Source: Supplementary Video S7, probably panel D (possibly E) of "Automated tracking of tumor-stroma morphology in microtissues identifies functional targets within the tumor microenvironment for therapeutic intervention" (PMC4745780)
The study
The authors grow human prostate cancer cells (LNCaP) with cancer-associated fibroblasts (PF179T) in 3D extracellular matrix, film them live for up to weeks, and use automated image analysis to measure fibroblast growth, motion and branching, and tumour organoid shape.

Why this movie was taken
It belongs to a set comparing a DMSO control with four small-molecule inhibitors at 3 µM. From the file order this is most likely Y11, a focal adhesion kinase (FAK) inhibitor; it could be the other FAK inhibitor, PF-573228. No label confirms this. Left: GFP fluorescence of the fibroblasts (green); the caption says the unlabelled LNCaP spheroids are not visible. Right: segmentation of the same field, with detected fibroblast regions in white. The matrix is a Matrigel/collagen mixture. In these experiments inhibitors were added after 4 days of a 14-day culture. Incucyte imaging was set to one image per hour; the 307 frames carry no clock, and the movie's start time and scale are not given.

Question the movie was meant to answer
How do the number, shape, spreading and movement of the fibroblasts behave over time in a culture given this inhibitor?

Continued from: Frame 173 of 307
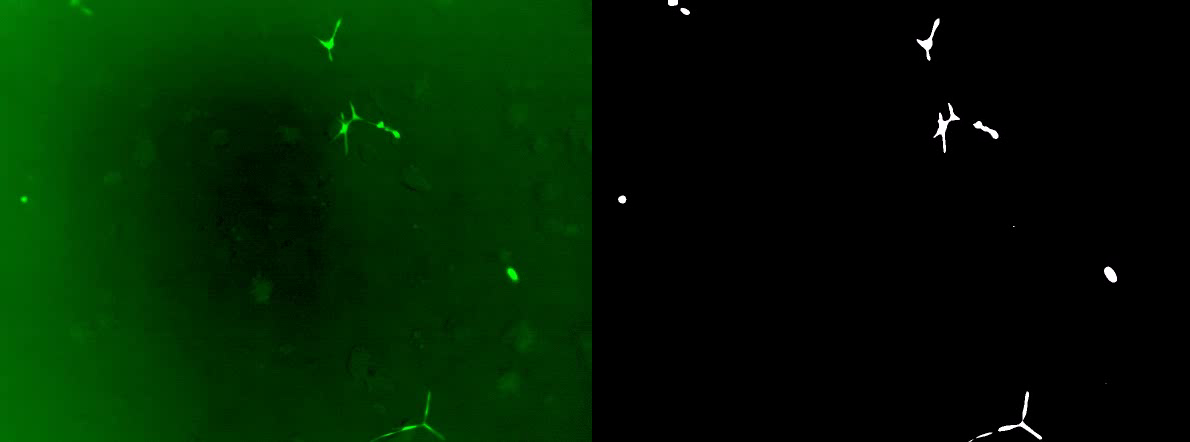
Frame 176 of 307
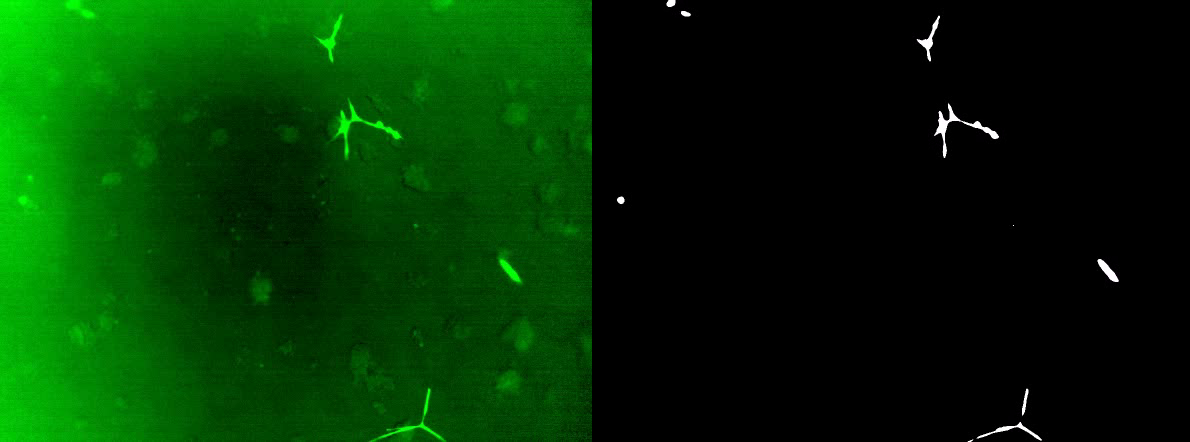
The right-hand fibroblast is spreading again. Over about three hours, if hourly, it lengthens step by step from a short oval to a slim spindle, undivided and along the oval's long axis. Most of this precedes the brightening at 176, so it is not a contrast effect. Its retraction was therefore reversible, which fits recovery after a disturbance and argues further against mitotic rounding. Protrusion probably follows aligned collagen or surviving adhesions, so adhesions can still be rebuilt if a FAK inhibitor is present.

The central cluster and upper-right cells now look linked by a continuous process, already joined in the segmentation at 175. The bridge probably thickened or came into focus; whether the membranes touch is unresolved. The other branched cells hold their arms.

The field-wide rise at 176 is not shared by the companion cultures, unlike the rises at 97 and 169. It is therefore probably an optical change in this well rather than another handling, and it leaves the day-7 handling intact. The faint rounded clumps it reveals, mostly present before, may be weakly autofluorescent LNCaP organoids, not new fibroblasts.

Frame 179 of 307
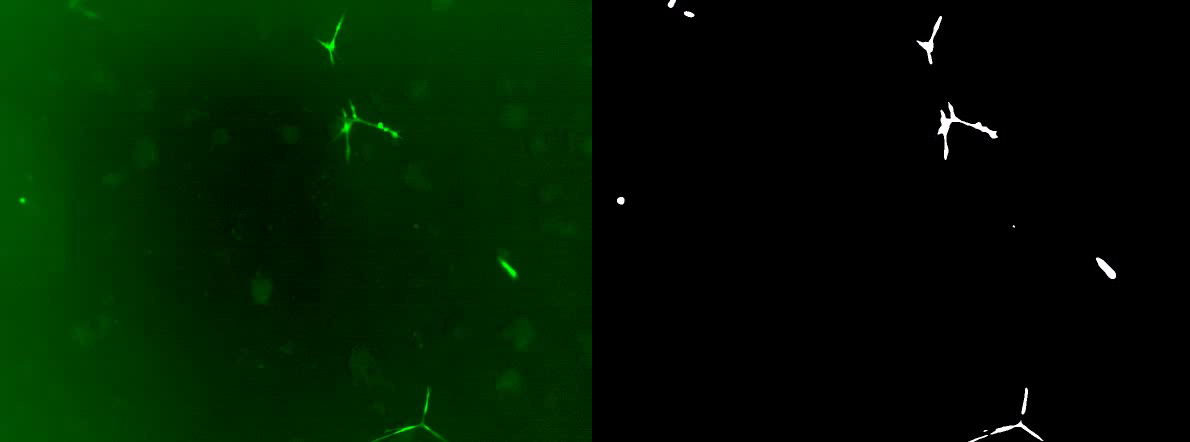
The surviving fibroblasts hold their spread shapes, with no clear migration, division or loss over about three hours, if hourly. The top cells and the bottom star keep their arms in place, as expected if established adhesions are balancing contractile pull. The central cluster stays linked to the upper-right cells, and the dimmer view at 179 resolves that link as a string of beads. It may be a thin process with local swellings or early fragmentation, and it does not prove membrane contact. The right-hand spindle has stopped lengthening and looks marginally shorter, too little to call a new retraction. The left-edge cell remains a small round spot that has not joined in spreading.

Fibroblast signal and background dim together at 179 while outlines barely change, so an exposure or display-scaling change is likelier than GFP loss. The brightening from 176 to 178 is confined to this well, so it says nothing about the handling at 169. The faint rounded clumps stay in place, still consistent with LNCaP organoids.

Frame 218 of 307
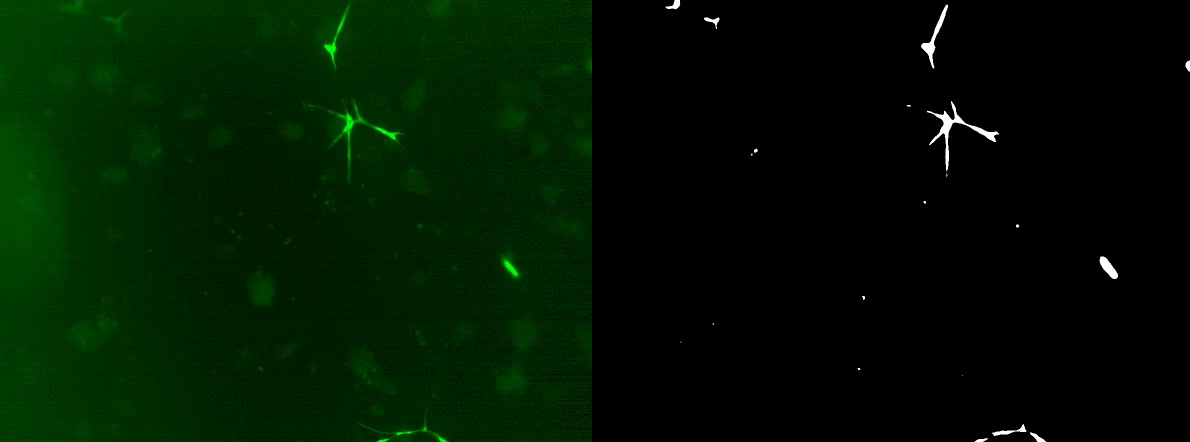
The surviving fibroblasts keep remodelling their arms, while two bodies die abruptly. The central cluster lengthens its lower arm and adds a lower-left and a long, thin upper-left process between about frames 185 and 199, giving a many-armed star. Its link to the upper-right cells smooths from beads to a continuous strand with a forked tip, which argues against early fragmentation. The top cell extends its upward arm to about 205, then loses its side spike. An upper-left cell near the field edge travels inward by about three cell widths and becomes three-pronged by about 205, so bodies can still migrate. The right-hand spindle lengthens, then shortens again.

The bottom star's upright arm holds a bright, spindle-shaped swelling that rounds to a bead by 210 and loses about three-quarters of its signal in one interval, leaving branched threads that thin by 214. The swelling was probably the body of a separate fibroblast that died, rather than a slowly withdrawn arm. The left-edge round cell also vanishes in one interval, between 217 and 218. In other cells GFP is lost mainly when the plasma membrane is perforated, while apoptotic cells that stay intact keep it (PMC6100089), so rupture fits both.

The faint clumps enlarge over this interval, as growing LNCaP organoids would.

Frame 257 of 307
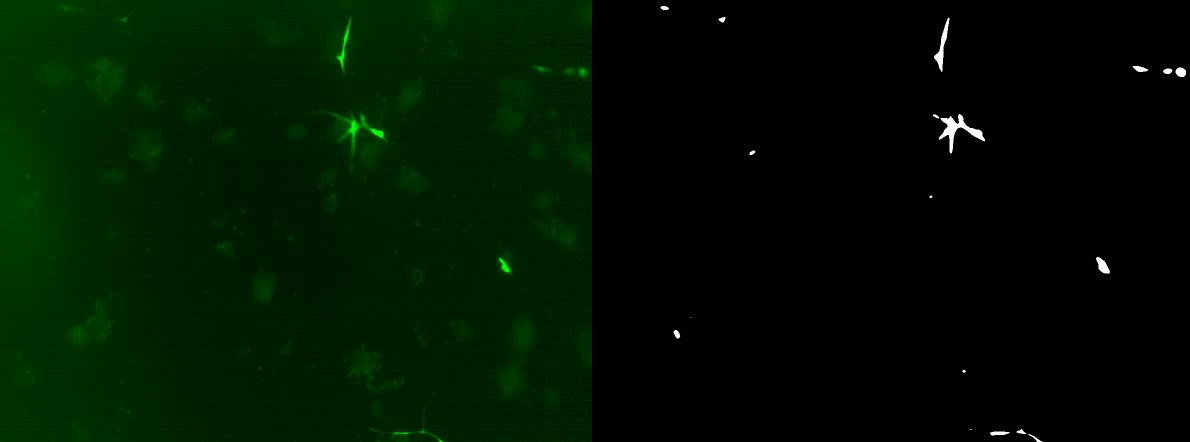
The surviving fibroblasts are now withdrawing more arm than they build. Over about 39 hours, if hourly, the central star's lower arm thins from about frame 237: its thick part shortens by nearly half and the segmentation loses the rest, but a faint distal thread still reaches most of the former length at 257, so cytoplasm has drained back from an arm that stays partly attached. Its arm toward the upper right shortens too, mainly from 244, and the forked tip becomes a thick end as it draws toward the centre. A bulky tip moving inward fits adhesion release under continuing actomyosin pull, or the linked upper-right cell being hauled in. The right-hand spindle shrinks to a small, knobbly body but stays bright, so it is contracting or declining rather than clearly dead. The upper-left cell loses its branched outline by 225.

One fibroblast does the opposite: at the right edge a beaded process reaches into the field by 231, and a round body follows inward by 257, as in protrusion-led migration. Motility therefore persists. Drug action, ageing medium or matrix softening could each explain the net retraction; no division is clear.

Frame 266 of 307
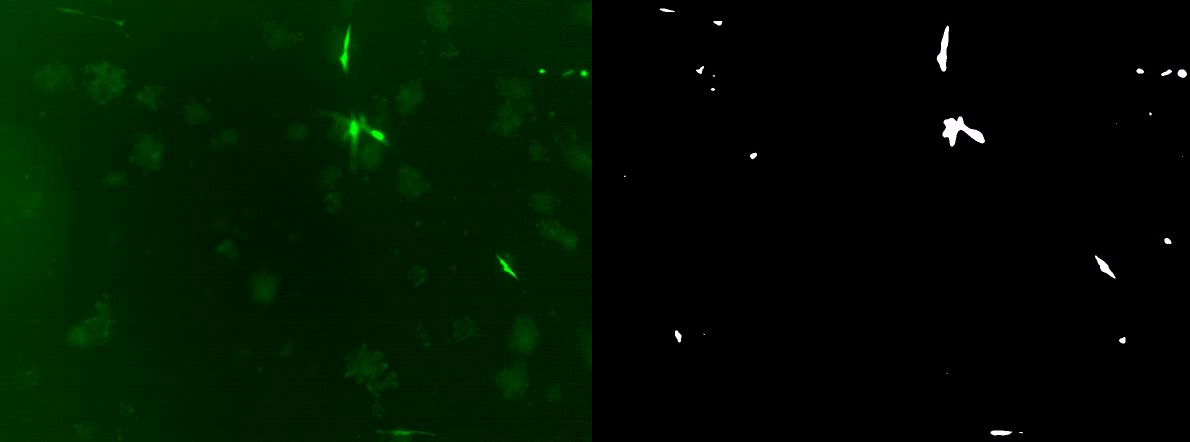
The surviving fibroblasts are no longer uniformly withdrawing. The right-hand cell respreads, lengthening stepwise from a knobbly body into a slim, two-tipped spindle by 265, along the axis it used before. My suggestion at 257 that it might be declining now looks wrong: it can still rebuild protrusions, probably guided by aligned collagen or remaining adhesions. This second clear recovery argues against complete adhesion failure if FAK is inhibited.

Elsewhere, arms are still being lost. The bottom star's thin upright thread fades at 261 and is gone by 262. Its right arm drops out of the segmentation but persists as a thinner, straighter process, as if losing the thread released the upward pull on their junction; local defocus may add to this. At the right edge, the leading part of the beaded process shrinks to a round spot without advancing. That weakens my migration reading and fits a stalled or fragmenting process.

The central star's blunter arms reflect focus, since they sharpen again at 265. New segmented specks mostly flicker over or near faint clumps, giving no evidence of proliferation.

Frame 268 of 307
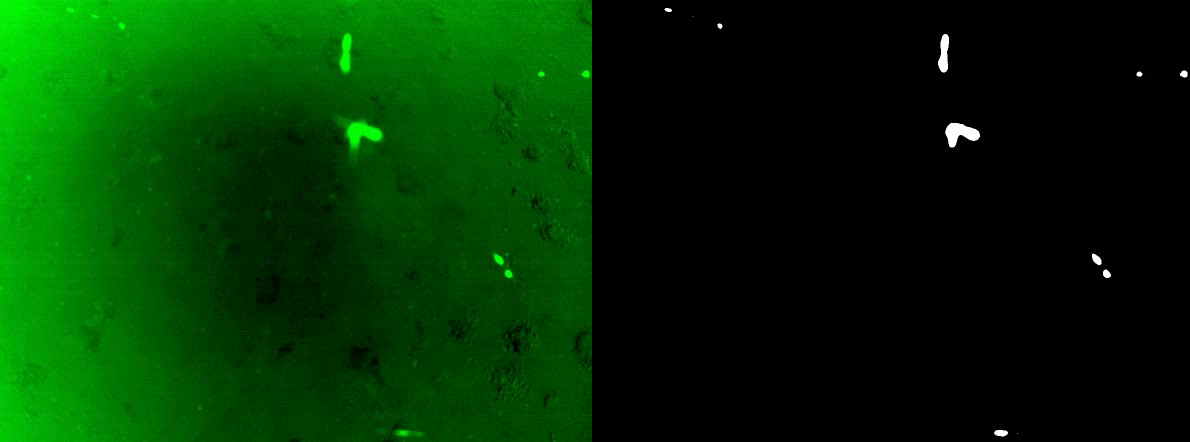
The surviving fibroblasts abruptly take on blunter, beaded shapes, probably because a medium change disturbed them. The background rise begins at frame 267, following those at 97 and 169, and each of the three is shared by the companion cultures. By hourly counting from plating they fall near days 4, 7 and 11, a plausible twice-weekly feeding rhythm, though this says nothing about inhibitor identity.

The right-hand spindle becomes two compact bodies along its former axis within one interval and stays that way at 268. With no rounded stage seen, beading or retraction around a thin, unresolved bridge is likelier than division; fragmentation remains possible. The top cell turns from pointed to dumbbell-shaped, and the central star loses its fine arms. Such synchrony fits acute contraction, but also lost contrast or focus, as happened at 169, so recovery will decide.

Many faint clumps now appear as dark, lumpy bodies in the same places, supporting unlabelled LNCaP organoids rather than fibroblasts.

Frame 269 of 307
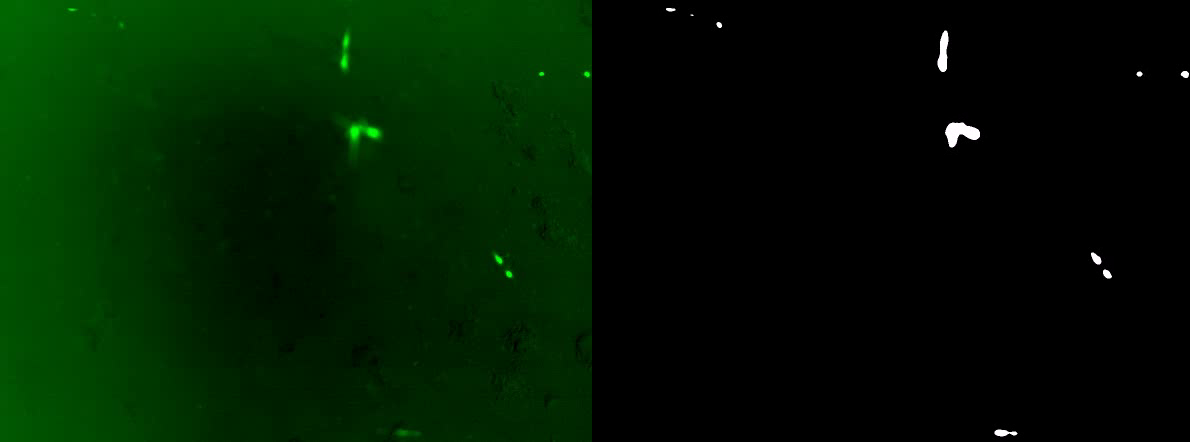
The surviving fibroblasts hold the compact shapes they took on around the presumed feeding, with no clear migration, division or loss in this interval. The right-hand cell stays as two bright bodies in the same positions. Their failure to move apart fits a beaded or retracted spindle better than daughters separating, but whether a thin bridge joins them is unresolved.

With less glare, the central star shows two bright bodies joined by a bent bridge, which favours two linked fibroblasts, possibly the original cluster with the upper-right cell drawn in. Faint traces of its upper-left and lower arms remain, so I overstated their loss at 268; weak contrast or focus hides at least part of them. The top cell looks slightly more tapered and the bottom cell regains a short side extension in the segmentation, both too small to call respreading.

Background and GFP signal dim together in one step, suggesting an exposure or scaling change rather than GFP loss. Recovery from handling therefore cannot yet be judged.

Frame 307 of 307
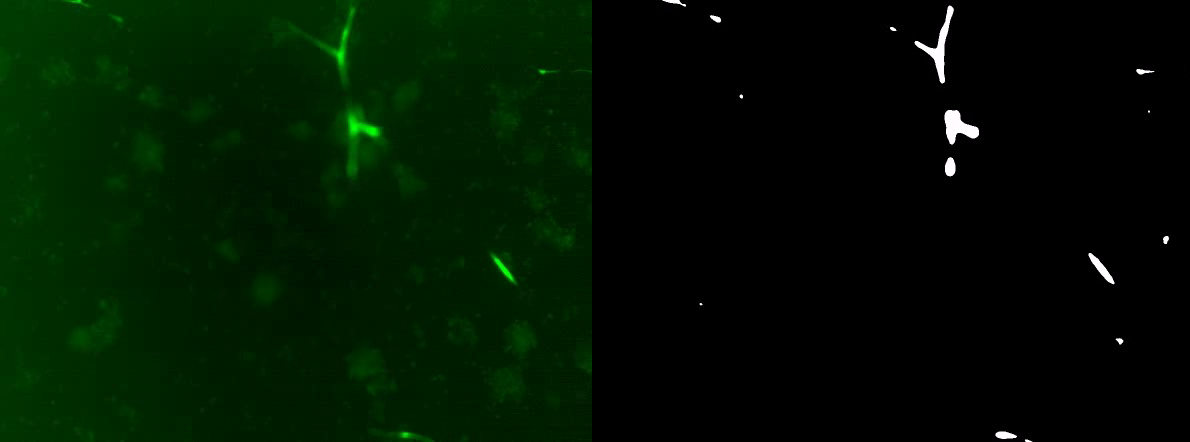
The surviving fibroblasts recover and end the movie spread. The right-hand cell's two bodies rejoin as one short rod by 271, then lengthen into a slim spindle by 307. That supports beading or retraction over division, and is its third respreading along one axis, probably guided by aligned collagen. The top cell forks by about 277, extends a long, thin side arm by 288, and later lengthens its lower process toward the central star without clear contact. The star's lower arm thickens again by 280, partly because background falls, but its upper-left arm fades by 307. The right-edge spot regains a thin process by 301, so it had stalled rather than simply fragmented.

No clear division or new loss occurs, and the probable LNCaP clumps stay in place. Overall, only a handful of fibroblasts remain from about 50, most lost before the presumed day-4 addition. Since day 4 the segmented fibroblast area has roughly doubled here, against about fivefold in the probable vehicle culture, which built a branching network. That fits weaker spreading under FAK inhibition, but this culture also reached day 4 with far fewer cells, and the compound is not confirmed.

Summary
Fibroblasts in this gel must grip matrix through integrins, stabilise adhesions and pull with actomyosin; FAK normally helps adhesions turn over. Times assume hourly images starting at plating. About 50 mostly rounded fibroblasts stay largely in place during the first day, while a few neighbours draw together. Detected bodies then fall to about 28 by frame 63 and 14 by frame 96 (day 4), probably largely through death, although focus loss and merging contribute. Several cells, early and late, lose nearly all their GFP within one interval, as when the plasma membrane ruptures. Meanwhile a few survivors extend processes. By frames 143–168 (days 6–7) they form spindles, a three-armed structure and a branched central cluster, which becomes many-armed by frame 218 (day 9). Arms then partly withdraw by frame 257, and some regrow by frame 307 (nearly day 13). Background jumps at frames 97, 169 and 267 (days 4, 7, 11) are shared by the companion cultures, so they probably mark plate handling; the jump at 176 is local to this well. After the shared jumps at 169 and 267, one or more fibroblasts become compact, then respread.

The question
Partly answered. Fibroblast number drops sharply, mainly before frame 96 and so probably before inhibitor addition, with no clear division afterwards. The probable vehicle culture also loses cells before day 4 (66 to 37 bodies), so early loss is not a drug effect. Shape changes from round (frame 1) to elongated and branched (96, 168, 218), with both retraction and spreading later (257, 307). Movement is mostly extension and withdrawal of arms; bodies travel little, apart from the upper-right cells (frames 104–143), an upper-left cell that moves inward (168–218) and possible drawing inward by 257. From frame 96 to 307 segmented fibroblast area roughly doubles here, rises about 1.7-fold in the probable second FAK-inhibitor culture, and rises about fivefold in the probable vehicle culture, which builds an extensive network. This fits the authors' statement that FAK blocking reduces fibroblast dynamics without abolishing protrusion. One field per condition, unequal cell numbers at day 4 and identities inferred from file order prevent a firm conclusion.

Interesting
First, several long-term survivors came from close pairs (top, centre, upper right, bottom; frames 1, 24, 96, 168). Contact might support survival or matrix engagement. Confidence is low: few cells survive, a bright single cell at right also does, and two neighbours at the left edge never spread and were lost. Testing: seed singles and defined pairs with a death reporter, with and without N-cadherin blockade.

Second, the right-hand fibroblast repeatedly shortens and respreads along nearly one axis (frames 169–176, 257–265, 267–307). Two of these episodes begin at shared plate disturbances, so handling may trigger them. Aligned collagen or persistent adhesions may store direction. The behaviour is fairly certain, the cause is not. Testing: image collagen by second-harmonic generation with tagged paxillin, and repeat medium changes with and without inhibitor.

Third, faint clumps, not visible at frame 1, are clear by frame 168, largely hold position and mostly enlarge to about frame 264, as they also do early on in the probable vehicle culture. They may be growing, weakly autofluorescent LNCaP organoids, although the caption calls these invisible; brightening or GFP debris uptake could add to the apparent growth. Confidence is moderate for organoids, low for uptake. Testing: label LNCaP red and compare monocultures.

